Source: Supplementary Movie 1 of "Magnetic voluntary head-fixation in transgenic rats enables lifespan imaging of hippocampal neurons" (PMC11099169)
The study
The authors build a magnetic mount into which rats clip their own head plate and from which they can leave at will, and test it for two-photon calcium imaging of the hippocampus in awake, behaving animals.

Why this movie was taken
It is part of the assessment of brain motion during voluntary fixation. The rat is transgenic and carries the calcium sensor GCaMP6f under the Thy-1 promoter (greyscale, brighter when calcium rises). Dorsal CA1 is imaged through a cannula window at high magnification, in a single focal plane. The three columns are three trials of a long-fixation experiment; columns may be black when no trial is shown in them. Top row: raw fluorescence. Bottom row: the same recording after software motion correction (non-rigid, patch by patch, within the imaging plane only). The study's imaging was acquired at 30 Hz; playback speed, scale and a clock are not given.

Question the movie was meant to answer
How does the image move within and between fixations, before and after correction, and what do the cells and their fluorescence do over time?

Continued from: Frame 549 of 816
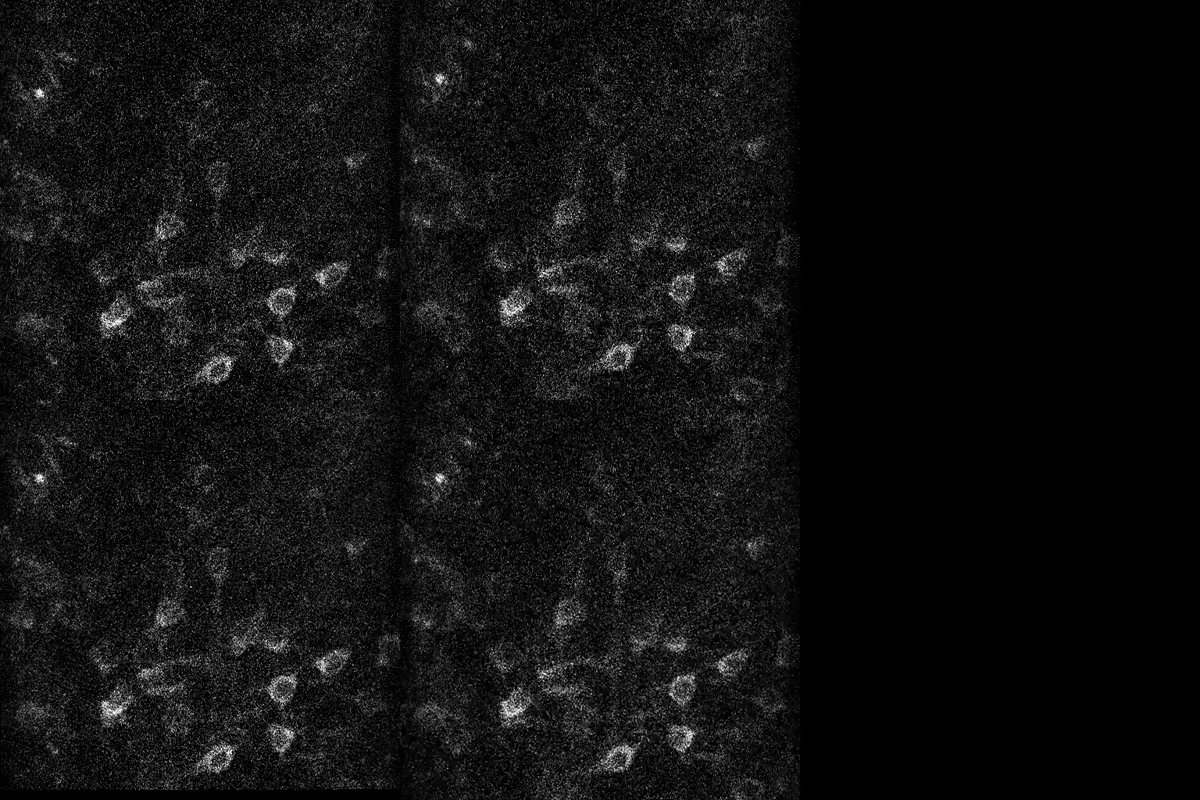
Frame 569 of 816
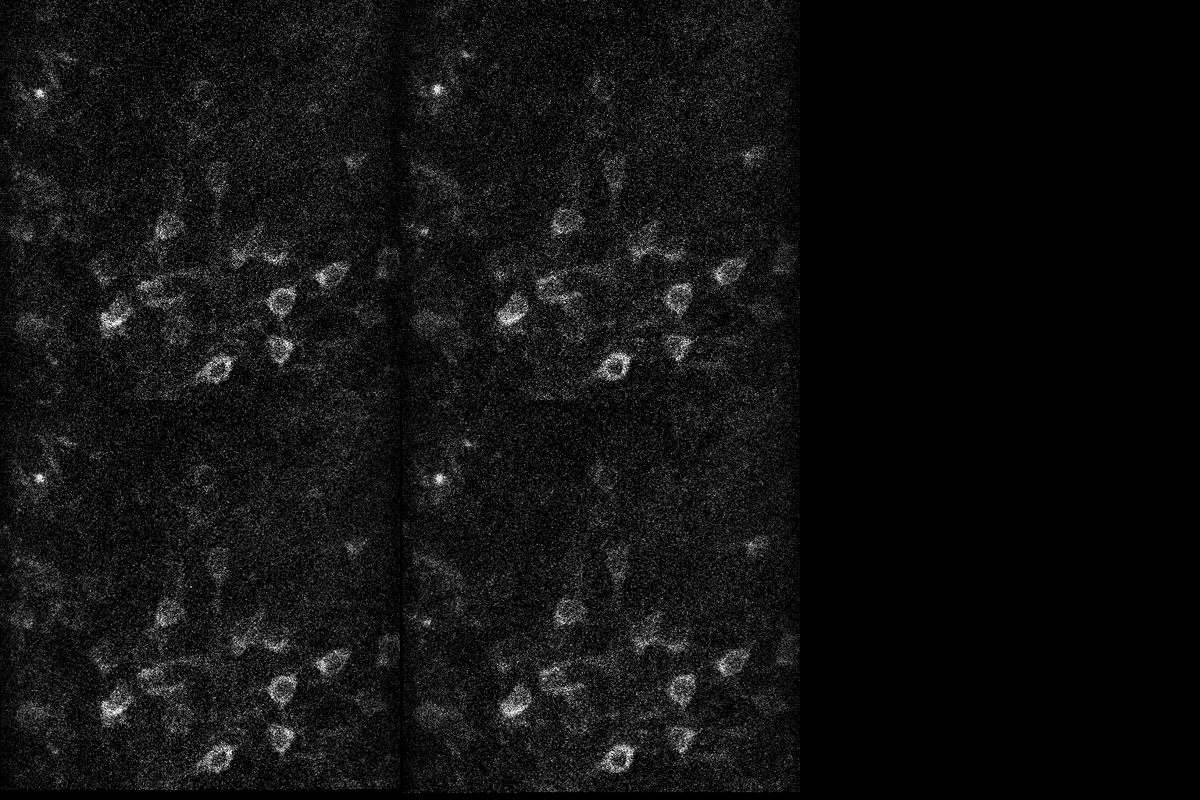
The tissue shifts in depth again near the end of this interval, moving part of the way back toward the section seen when the second fixation began. Through frame 566 the bright ring keeps its tapering process and its partner stays triangular. By frame 569 the ring is a rounder annulus around a dark nuclear centre with only a faint tail, and the partner has thinned. The rounded soma farther up the field and the middle group sharpen at the same time. The ring and partner have changed together like this before, which suggests the brain keeps moving along much the same axial path rather than drifting steadily away.

Before correction, the cells creep slightly in one direction and then step further with the depth change, by about a third of a soma width in all. Correction cancels the sideways part but leaves the altered outlines. The grainier signal around frames 552–559 affects the whole field, so it is not neural activity, and no clear burst stands out.

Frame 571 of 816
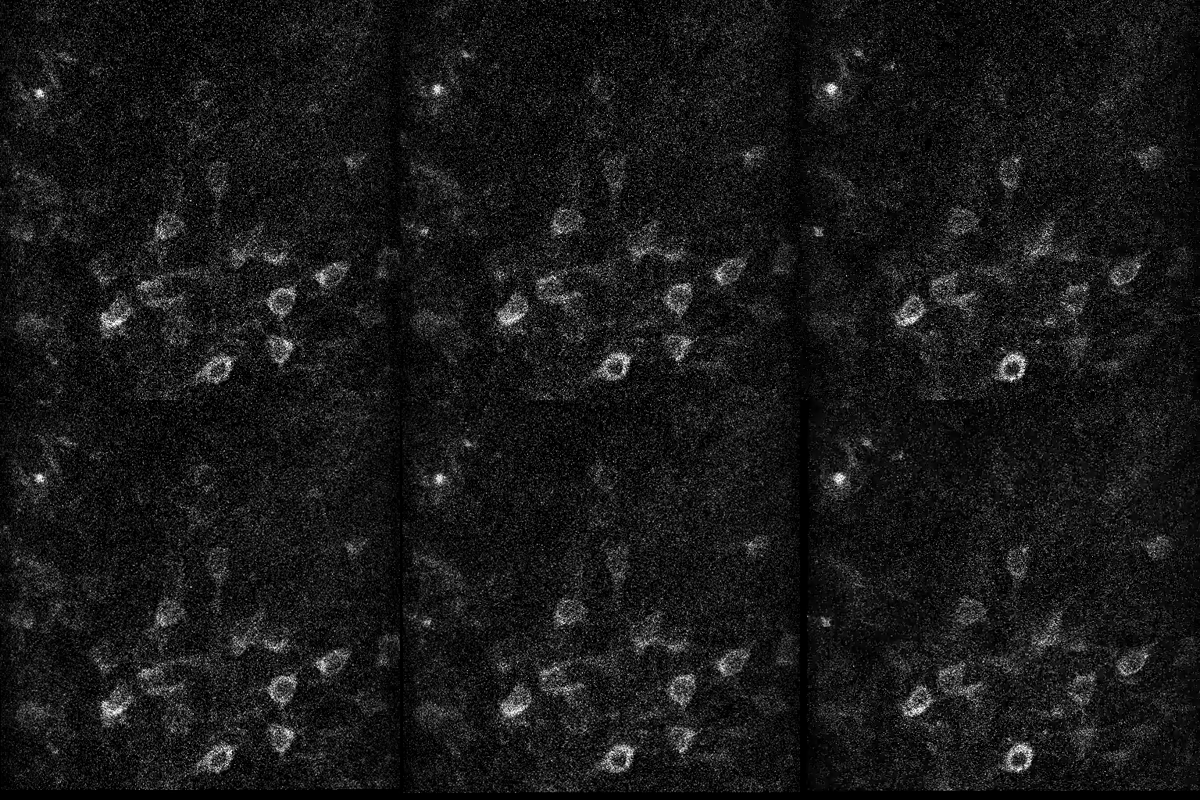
The rat has begun a third fixation, and the same patch of CA1 is again under the objective. The bright ring, the lopsided cell, the middle group and the dimmer somata farther up keep their arrangement. Before correction they lie only about a sixth of a soma width from their places at the end of the second trial, and correction nearly removes that offset.

Depth again jumps between trials. The ring is a clean annulus without a tail, its partner is almost lost, and the soma above the partner is fainter, while the uppermost soma of the chain gains a clear outline. This is nearly the same section that opened the first and second fixations, and the raw cells lie within about a fifth of a soma width of where those trials began. Re-fixing the head thus seems to reset the brain to one starting position more closely than it then stays there. The lopsided cell now shows a dark nuclear centre, so its lopsidedness partly reflects the height of the cut. The dimming of the partner is probably refocusing; firing cannot yet be judged. The first two trials appear held on their last views.

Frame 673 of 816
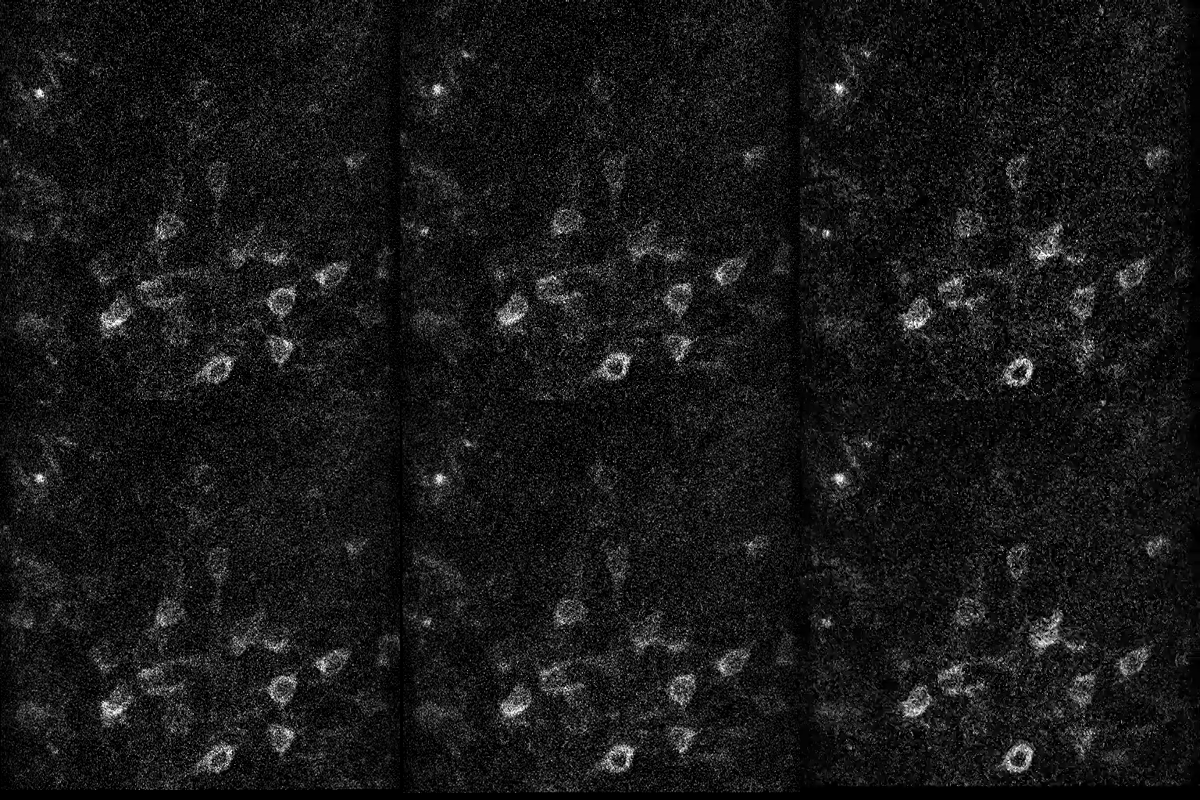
A neuron in the middle group fires its strongest probable burst in this third fixation. Its dim, angular soma more than triples in brightness at frames 621-625, about 50 frames after the trial began, with thin dendrites radiating from it. The decay is interrupted by a second rise near frames 637-641, as if more spikes followed, and the soma nears baseline by about frame 661. The ring and other somata keep the same section throughout, so refocusing cannot explain it. Place, shape and dendrites match the cell active in both earlier trials. A small further rise near frames 667-673, at almost unchanged depth, suggests another weak burst. Earlier, at frames 581-583, the branched process in the far corner brightens and mostly fades within several frames; the same dendrite lit up in the second trial.

The tissue moves only modestly in depth. The ring's partner partly reappears between about frames 589 and 617 and is nearly lost again from 620. At frame 619 the raw cells step by about a quarter of a soma width, as the depth returns, but a similar step the other way near frame 667 brings little depth change, so sideways and axial motion are only loosely linked.

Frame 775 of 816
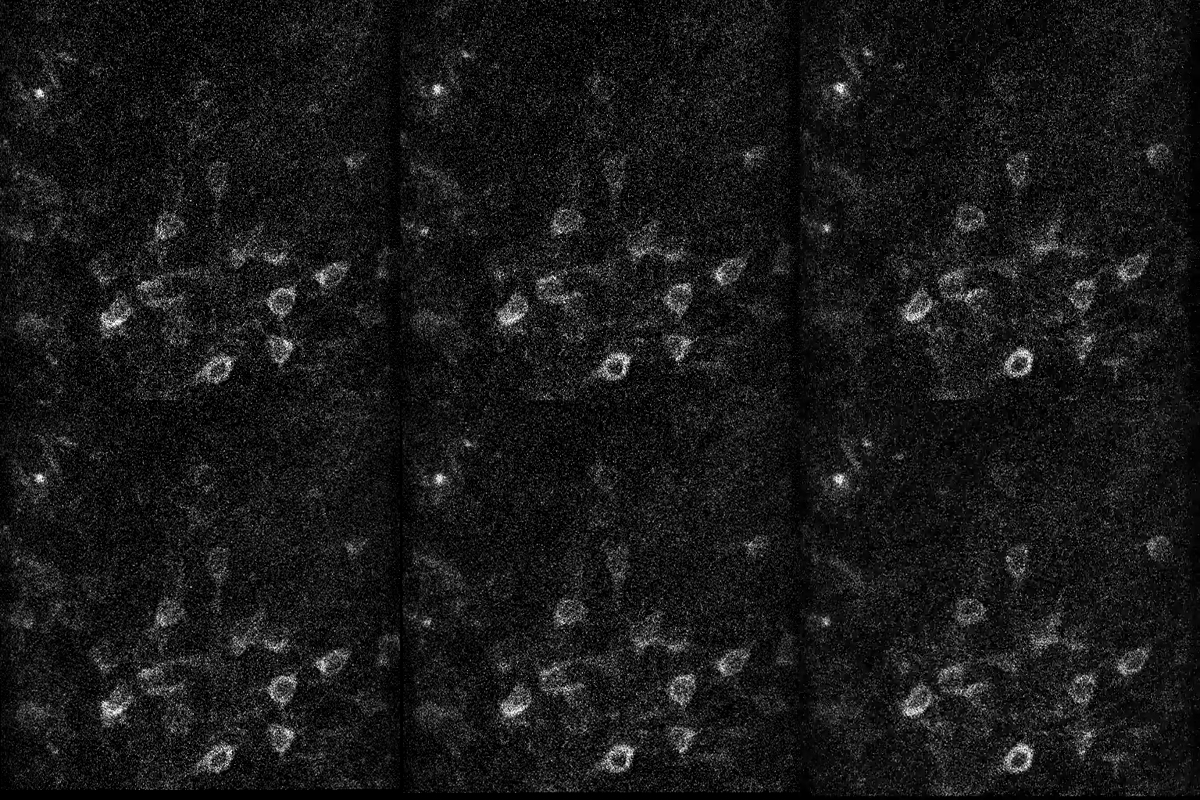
A branched dendrite in the far corner gives its largest calcium transient while the tissue swings repeatedly in depth. It brightens at frame 705, climbs in steps to nearly three times baseline by frame 713 and is near baseline by frame 721, with the same branching shape seen at frames 379 and 583. A process near the opposite edge rises in the same sampled frame, 705, and fades within about six frames. Both stand out from frames in which the somata had a similar section, so calcium entry fits better than refocusing, and the stepwise climb suggests repeated bursts. The cells that own these processes are not in the plane, and their shared onset may be coincidence or common input. The middle-group soma fades from its weak rise at frame 673 to baseline by about frame 701.

The ring gains its tapering process as its partner fills out at frames 690 and 758, and both reverse at 724-741 and again by 775. This recurrence suggests that the brain moves around a limited axial range. The raw ring moves less than a fifth of a soma width between frames 673 and 691 despite the large depth change, yet shifts about a third by 707, so sideways motion does not predict depth.

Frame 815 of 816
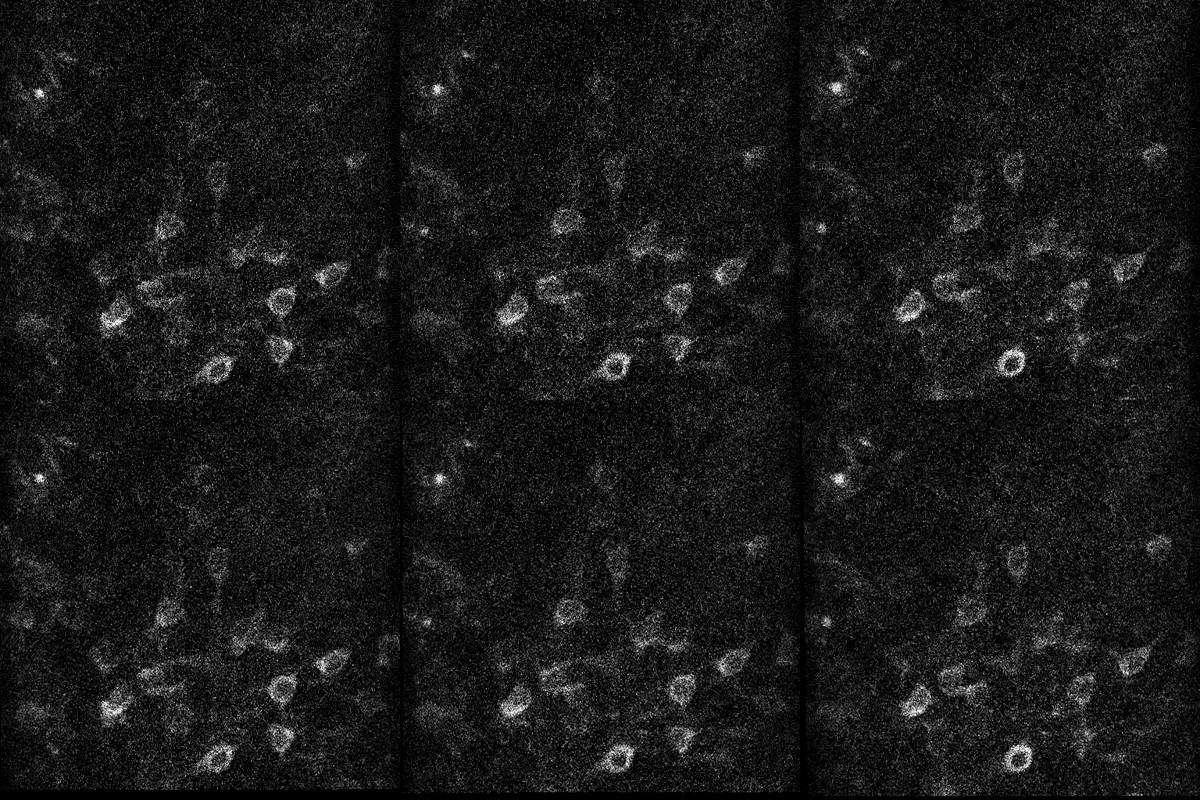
The recurrently active neuron in the middle group probably fires again, more weakly, near the end of the third fixation. Its angular soma and the bases of its dendrites brighten by about half at frames 785-789, then return close to baseline by about frame 795. The bright ring remains a clean annulus and its partner a faint patch throughout, so a small calcium transient fits better than refocusing. The rise is only about a fifth of the one at frame 625, perhaps reflecting fewer spikes. At frame 795 faint fragments of thin process also brighten near the far corner, close to the branched dendrite, and fade within several frames.

The tissue holds nearly the same depth here, close to the section with which the trial opened, without the large axial swings seen earlier. It still jitters sideways, moving about 0.7 of a soma width between frames 795 and 805, and correction keeps the ring in place. Only slight refocusing appears, as the soma beyond the ring's neighbours gains a pointed process by frames 808–815. Across all three fixations the same neurons remain identifiable, while depth motion remains the uncorrected confound when reading their calcium.

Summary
Pyramidal neurons of CA1 fire in sparse bursts. Calcium entering during each burst brightens GCaMP6f, which fades as the calcium is cleared. The movie shows this in a small, recognisable group of neurons, probably mostly pyramidal, while the brain moves beneath a fixed focal plane.

In the first fixation (frames 1–346), a middle-group neuron brightens at frame 53 and nears baseline by 86. The tissue then moves in depth, furthest near 219, returns almost to its opening section at 289 and moves partly out again. In the second (347–570), the same neuron brightens at 393, a curved process at 439, several cells weakly together at 483, and a neuron at the field's edge at 497; depth drifts slowly from about 440 and partly reverses at 569. In the third (571–815), the middle-group neuron peaks at 625, rises again near 640 and weakly near 673 and 785; a branched corner dendrite, also active at 379, lights up at 583 and 713. Depth swings near 690 and 757, then steadies. The briefest transients halve in about four frames. If each frame is one 30 Hz acquisition, that is about 130 ms, near the 140 ms reported for a Thy1-GCaMP6f mouse line (PMC4177405).

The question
The movie answers this largely. Within fixations, raw cells typically lie 0.1–0.2 of a soma width from their median position, and 95% of sampled frames lie within about 0.3–0.4. The full range reaches 0.75–1.1 soma widths along the more mobile axis, with large swings at 289, 335–345, 489–503 and 795–805. Between fixations the tissue resets: all three begin within about a fifth of a soma width of one another and at nearly the same depth, even when the previous trial ended elsewhere (347, 571). In-plane correction removes the sideways offsets, including the uneven displacement at 447. It cannot undo depth motion, seen as changed cross-sections near 219, 307–345, 500–567, 690 and 757. The same neurons remain identifiable in all trials, and separate cells brighten transiently at times when the section is stable. Without a scale or clock, distances in micrometres and exact rates cannot be given, and the causes of motion are unseen.

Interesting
1. The middle-group neuron first brightens strongly about 52, 45 and 51 frames into the three fixations, and the raw tissue shifts about a fifth of a soma width in the same direction within several frames of each burst. The cell could respond to a task event such as reward, mark elapsed time, or accompany a movement. The similar timing is measured, but three trials read after the fact are weak evidence, and the movie does not show when clamping occurred. Aligning calcium over many trials to clamping, licking and reward, with the reward delay varied, would separate these.

2. Each fixation opens at nearly one depth, and the brain then moves away and back along what looks like the same path. The mount may set a reproducible rest position from which posture or effort displaces the brain elastically. The reset is well supported here, the cause a guess. Depth tracking with an inactive reference label, as used elsewhere to correct axial motion (PMC7318612), together with video and head-force recordings, would test it.

3. At frame 483 the lopsided cell, its neighbour, a chain soma and, one sampled frame later, an edge process brighten weakly together. In mice, synchronous CA1 calcium events often accompany sharp-wave ripples (PMC9640218); a ripple, common input or slight local refocusing could explain this one. I am only moderately confident that it is firing. Simultaneous field recording with a calcium-insensitive fluorophore would decide.

